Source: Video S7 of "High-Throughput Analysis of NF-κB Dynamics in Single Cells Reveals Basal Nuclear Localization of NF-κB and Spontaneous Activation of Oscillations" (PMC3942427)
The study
The authors develop automated imaging and analysis to follow where the transcription factor NF-κB is located in single living cells, with and without the inflammatory signal TNF-α.

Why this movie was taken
It is a single-cell example from the 10 ng/ml TNF-α experiments. The cells are GFP-p65 knock-in mouse embryonic fibroblasts; green is GFP-tagged p65, an NF-κB subunit, at physiological levels. Nuclei were stained with Hoechst for segmentation, but that channel is not shown. Top left: close-up of the tracked cell; top right: wider view around it. The image axes have no units (probably pixels) and there is no scale bar. Bottom: NT(t), the nuclear share of the cell's total GFP signal (0 to 1), drawn against time in hours. Confocal, 20× objective, open pinhole (about 10.7 µm slice). Frames are 6 min apart; counter 000 to 060, 0 to 6 h. TNF-α was added at the second time point.

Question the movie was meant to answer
How, if at all, does the distribution of p65 between nucleus and cytoplasm change over time in one cell given TNF-α?

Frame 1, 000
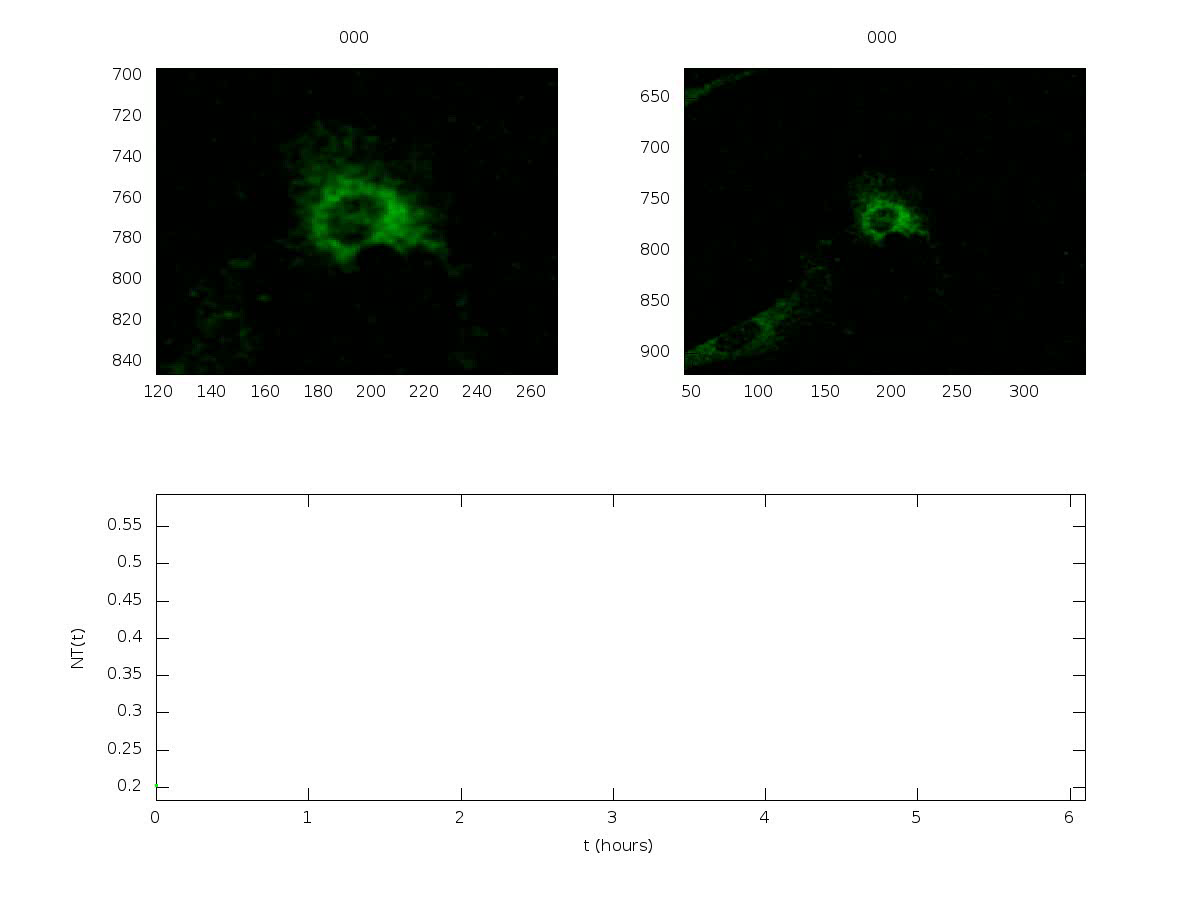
This fibroblast is holding its NF-κB in reserve: before TNF-α arrives, p65 fills the cytoplasm and is brightest in a ring around a dim nucleus, and the nuclear share is only about 0.2. Part of that 0.2 may not be nuclear at all, because the thick optical slice also collects p65 from cytoplasm above and below the nucleus. The elongated neighbour also has a dark nucleus within a brighter cell body, so the resting state is not peculiar to the tracked cell.

From other work, p65, usually paired with p50, is kept in the cytoplasm by IκB proteins, which mask its nuclear localisation signal and favour export. TNF-α binding to its receptor activates the kinase IKK, which marks IκBα for destruction by the proteasome. Freed p65 then enters the nucleus and switches on inflammatory and survival genes, along with its own inhibitors, IκBα and A20. New IκBα can strip p65 from DNA and carry it back out, a delayed negative feedback that can produce pulses.

GFP is fused to p65 at its own gene, so the loop runs at near-natural dose. The experiment asks how this one cell moves p65 between compartments once TNF-α is added, at the next time point.

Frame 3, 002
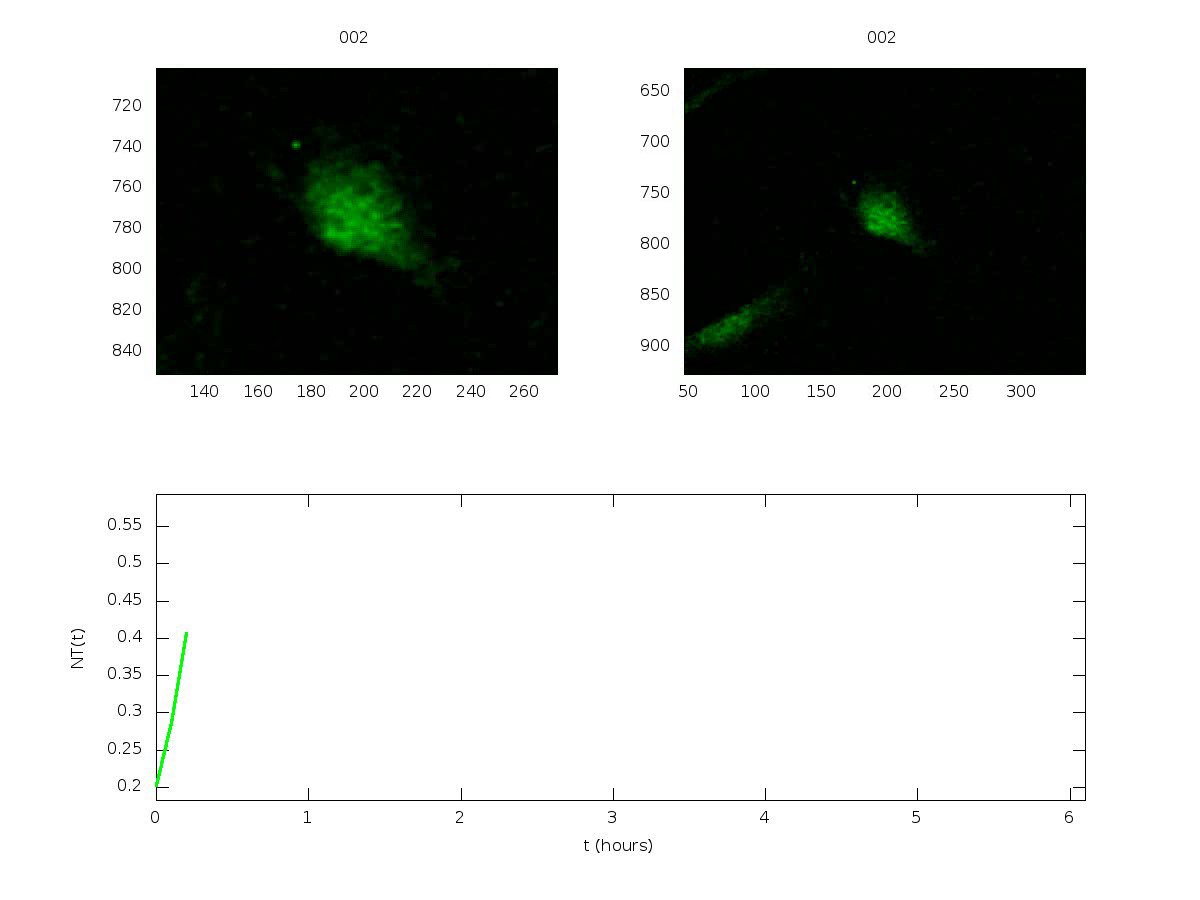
The fibroblast has begun sending p65 into its nucleus, within about 6 min of TNF-α addition. The nucleus was still dim inside its ring at clock 001, but by 002 it is clearly brighter than the cytoplasm around it, while the outer cytoplasm has faded. The nuclear share has doubled to about 0.41, so over half the p65 is still outside. The elongated neighbour's dark nucleus fills in at the same time, which fits a shared stimulus. Frame 002 looks softer, but blur alone would not make a dark nucleus brighter than its surroundings.

So fast a shift points to redistribution of existing p65 rather than new synthesis. Probably IKK is already active and IκBα is being destroyed, letting import outpace export; neither is imaged here. The first step, from 0.20 to 0.29, is not matched in the cell: at 001 the nucleus is almost as dark relative to its ring as at 000, about half as bright. The plotted share may be averaged over neighbouring frames, or shifted by cell shape or segmentation, so true entry is probably confined to the interval after addition and steeper than the line suggests.

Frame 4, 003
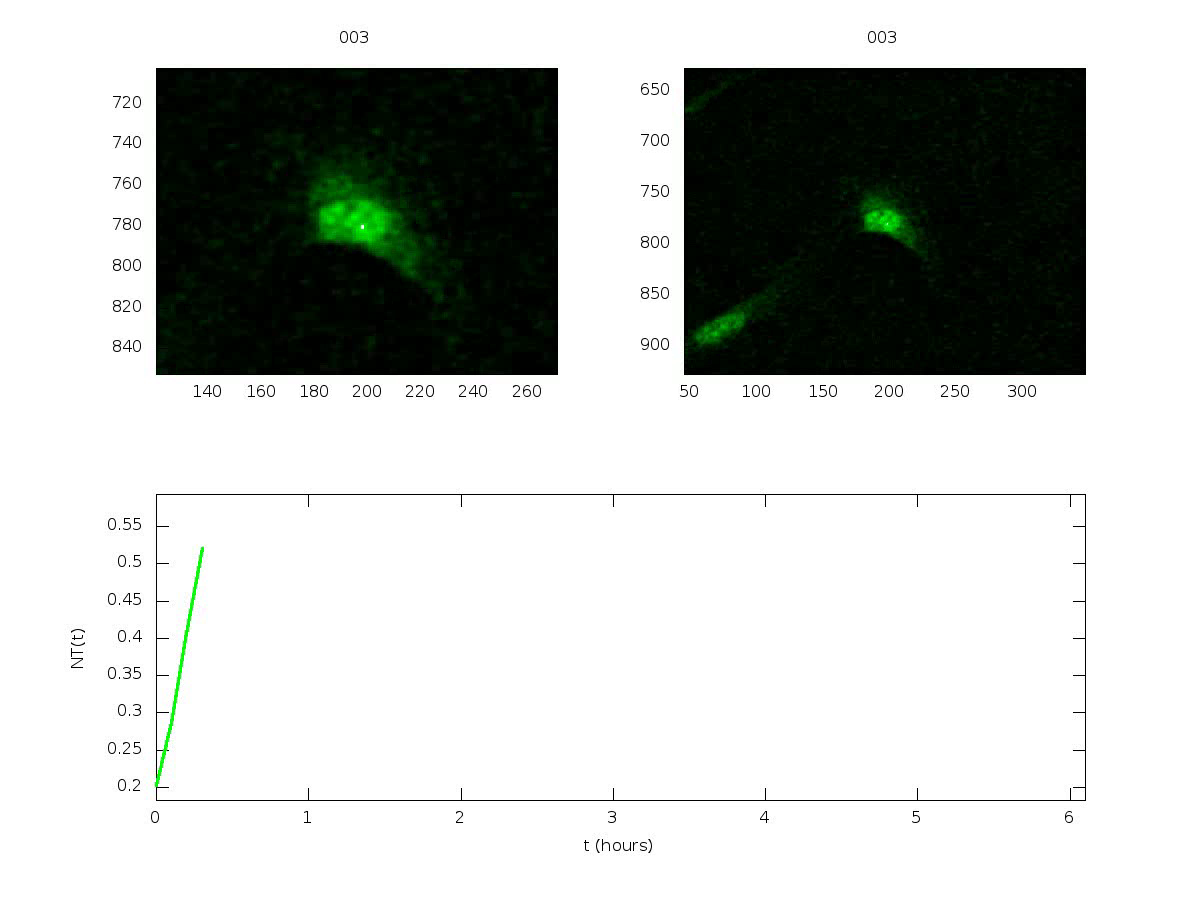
The fibroblast now holds about half of its p65 in the nucleus, roughly 12 min after TNF-α. The nucleus stands out as a bright, sharply bounded oval against dimmer cytoplasm, reversing the resting pattern, and the nuclear share reaches about 0.52. Because the nucleus covers much less area than the cell body, p65 is clearly more concentrated inside it than outside. The neighbour's nucleus has also become its brightest part. Blur could even out the rings but not make nuclei brighter than their surroundings, so this strengthens the reading of real import at 002.

The share rose by about 0.11, nearly as much as in the previous 6 min, so import still outpaces export with little sign of slowing. Probably IκBα is still being destroyed faster than it is replaced. The dimmer patches inside the nucleus may be nucleoli, which p65 would largely avoid, but no marker here confirms that.

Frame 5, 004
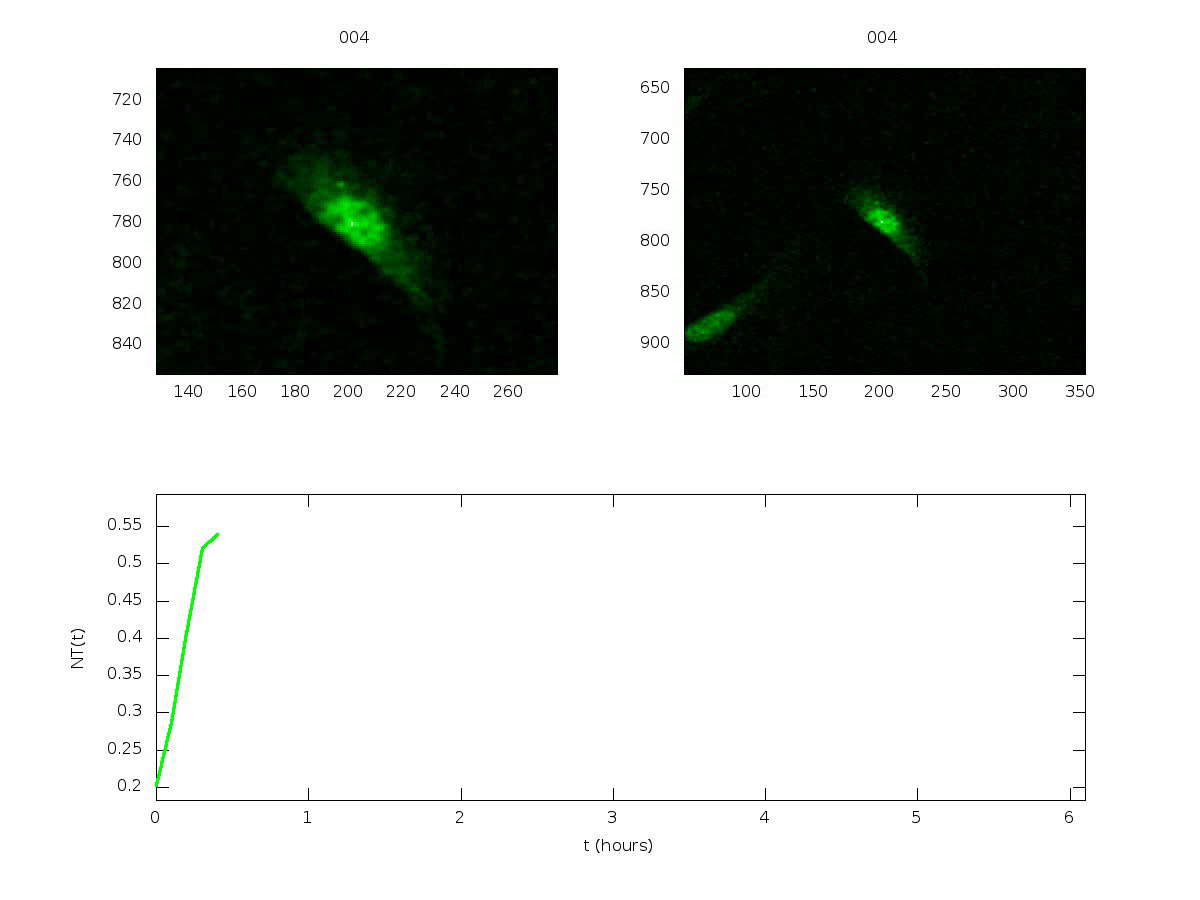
Net p65 import in the fibroblast has nearly levelled off about 18 min after TNF-α: the nuclear share rises only from about 0.52 to 0.54, against roughly 0.11 in each of the two previous intervals. The nucleus is still clearly brighter than the cytoplasm, and so is the neighbour's, so neither cell has begun visibly clearing p65.

Probably import and export are approaching balance, as the pool of newly freed cytoplasmic p65 runs down and the p65 already inside shuttles back out. Some p65 may also stay tethered by IκB that has not been destroyed. Newly made IκBα could contribute, but in other work it usually builds up somewhat later.

The cell has also straightened its concave edge into a spindle, and its nucleus has turned to lie along the new long axis. This is probably cytoskeletal remodelling during ordinary fibroblast movement; nothing here ties it to TNF-α. It could slightly affect the measured share, so one small step does not yet establish a plateau.

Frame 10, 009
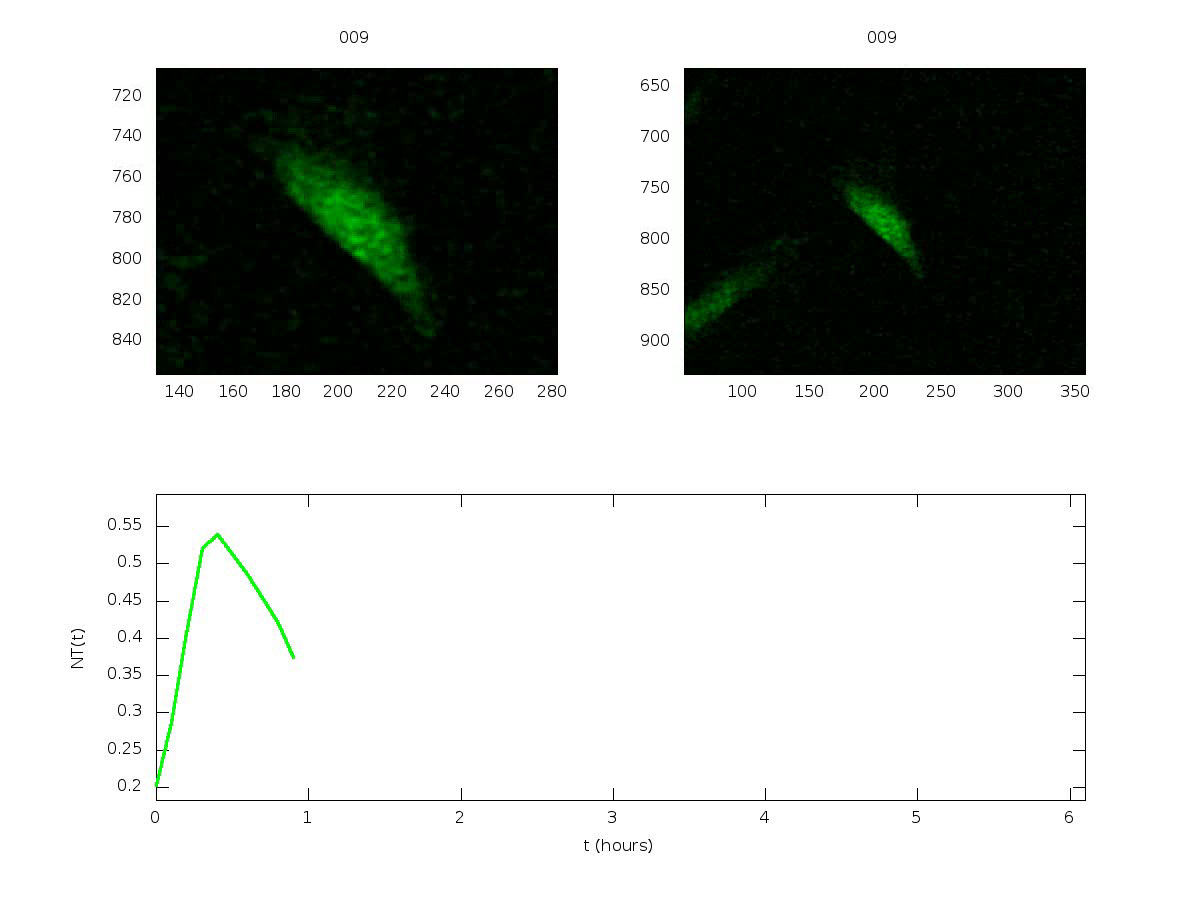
The fibroblast is now sending p65 back out of its nucleus. The nuclear share peaked at clock 004, so that slowdown was a turning point rather than the start of a plateau. It then falls at every step, from 0.54 to about 0.37 at 48 min after TNF-α, still well above the starting 0.2. Both ends of the cytoplasm brighten by about a third as the nucleus dims by about a quarter, until the nucleus is only slightly brighter than the cytoplasm beside it. This favours relocation over p65 being destroyed in the nucleus, which would not refill the cytoplasm. The neighbour's nucleus also loses its contrast as its long process brightens, so the reversal is shared.

Export is slower than entry: it builds from about 0.025 to 0.045 per frame, against roughly 0.11 during the fastest import. That fits the delayed feedback, in which IκBα must be transcribed and translated before it can enter the nucleus and remove p65. Waning IKK activity probably helps by letting new IκBα survive. Neither is imaged, so the mechanism remains inferred.

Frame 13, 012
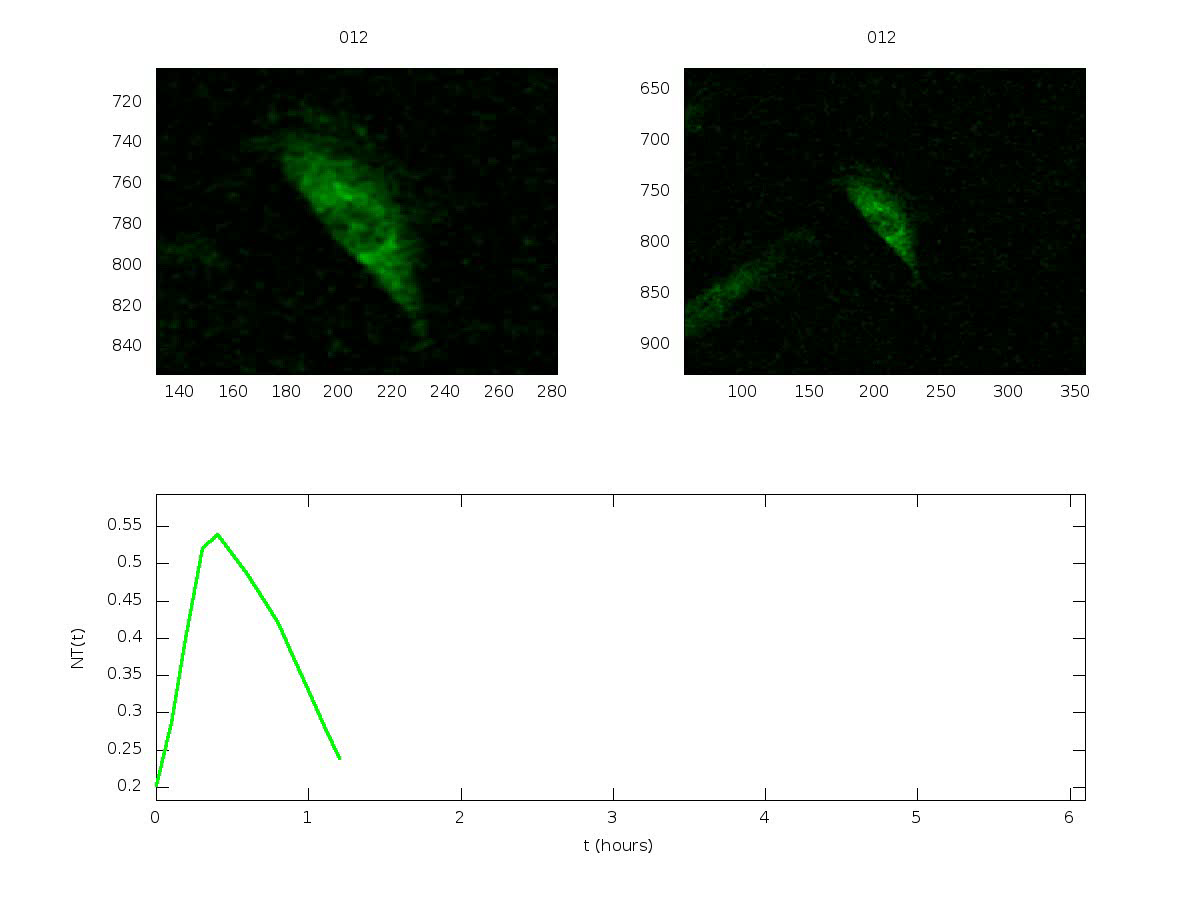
The fibroblast has nearly finished returning its p65 to the cytoplasm, about 66 min after TNF-α. The nuclear share falls steadily from about 0.37 to 0.24, close to the starting 0.2, and the nucleus passes from matching the cytoplasm to a mottled, dimmer oval with brighter p65 around it. This partial return of the resting ring means p65 is again more concentrated outside the nucleus. The neighbour's nucleus no longer stands out either.

Net loss stays at about 0.04 to 0.05 per frame although less p65 remains inside. Just after the peak, the nucleus lost roughly 5% of its share per frame; now it loses nearer 15%. Simple leakage at a constant rate would slow as the nucleus emptied, so export has probably strengthened, import weakened, or both. Accumulating IκBα could do both, by carrying p65 out and masking its localisation signal. No TNF-α removal is described, so the cell appears to be ending this pulse itself.

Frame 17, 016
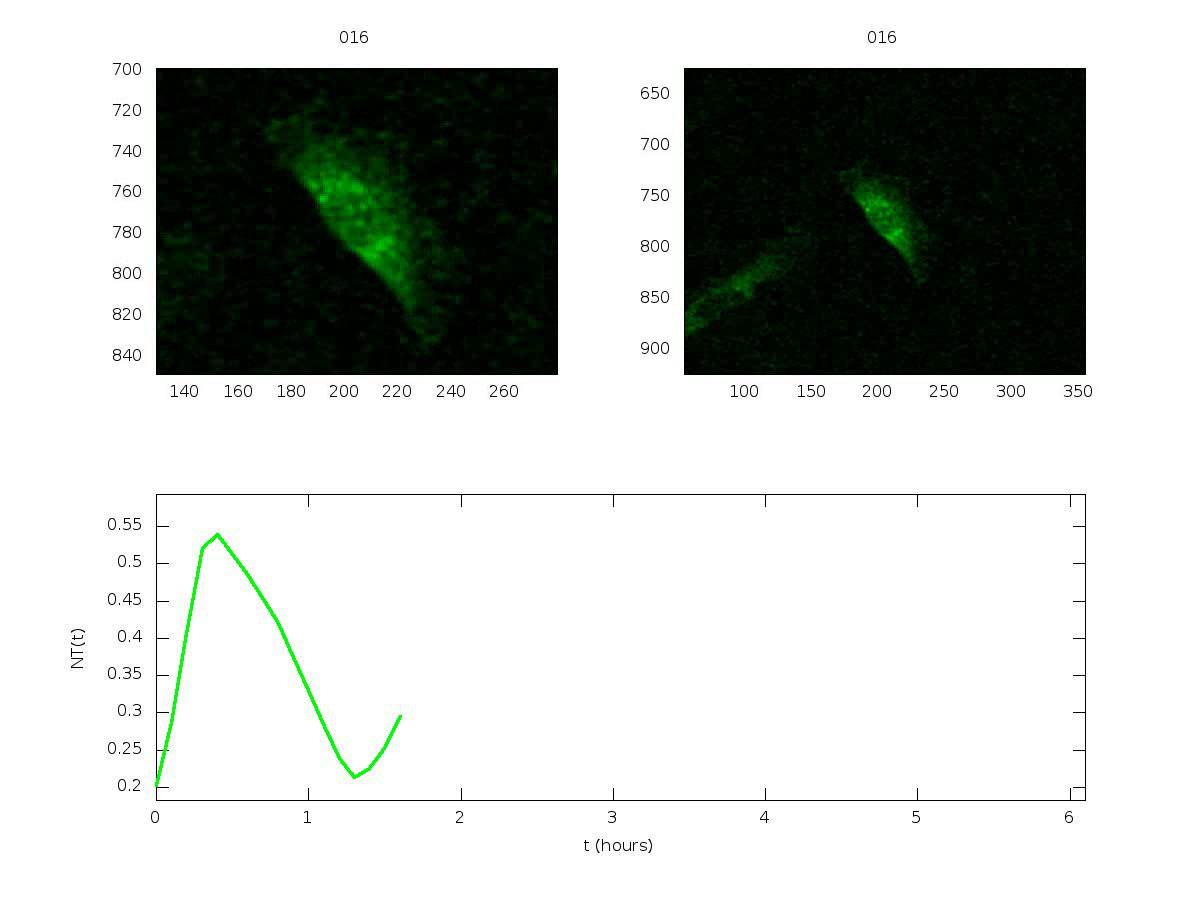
The fibroblast completes its first p65 pulse, then begins drawing p65 back into its nucleus. The nuclear share bottoms out at about 0.21 at clock 013, 72 min after TNF-α, with the resting pattern restored: a dark oval nucleus inside a bright perinuclear ring, equally plain at 014. The share then climbs to about 0.295 by 016, as the nucleus fills in and loses its clear boundary. Frame 016 looks softer, which could exaggerate that last step, but the rise spans three intervals and began while the ring was still sharp.

Re-entry starts gently, with steps of roughly 0.01, 0.03 and 0.04, against 0.11 during the first import. Probably TNF-α is still driving some IKK activity. Once p65 left the nucleus, IκBα transcription would fall, letting degradation overtake resynthesis and free p65 again. A20-dampened IKK activity could explain the slower start. The neighbour has also regained a dark nucleus between brighter stretches of cytoplasm, so it too completed the first pulse. Its nucleus is still dark at 016, so the two cells, which entered together after TNF-α, are beginning to drift out of step.

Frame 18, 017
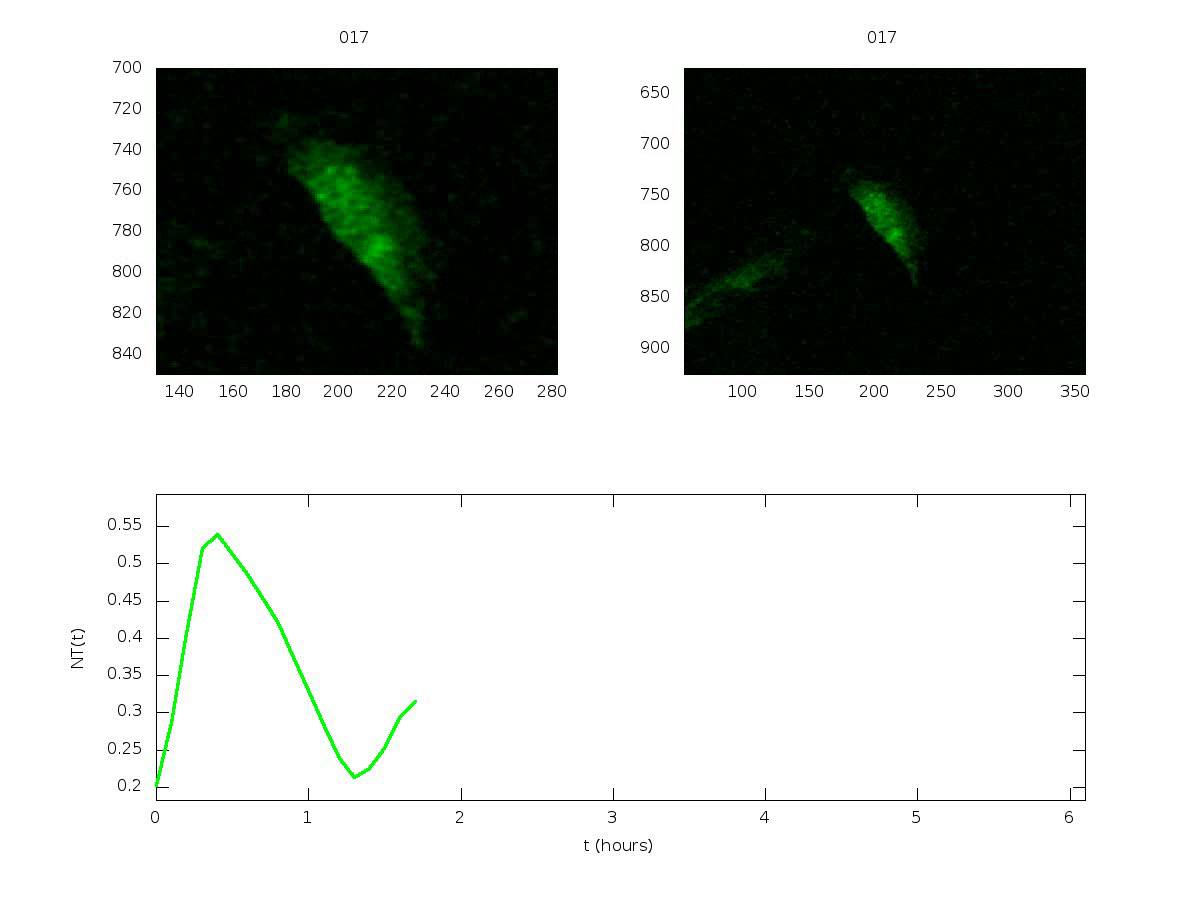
The fibroblast is still gaining nuclear p65 96 min after TNF-α, but more slowly: the nuclear share rises from about 0.295 to 0.315, less than half the previous step. The nucleus now blends into the cytoplasm around it, and the brightest p65 still lies in a patch near the nucleus's tapered end, so p65 has re-entered without becoming concentrated as it was at the first peak. The cell's edges look a little crisper than at 016, yet the share has not dropped back, which supports real re-entry over blur.

During the first import, the nucleus passed this same share while gaining about 0.12 per frame. A similar fraction of p65 lies outside now, so shortage of cytoplasmic p65 cannot explain the slower entry. More likely, less of it is free, because resynthesised IκBα still holds much of it and IKK is weaker. One smaller step does not yet mark a second peak.

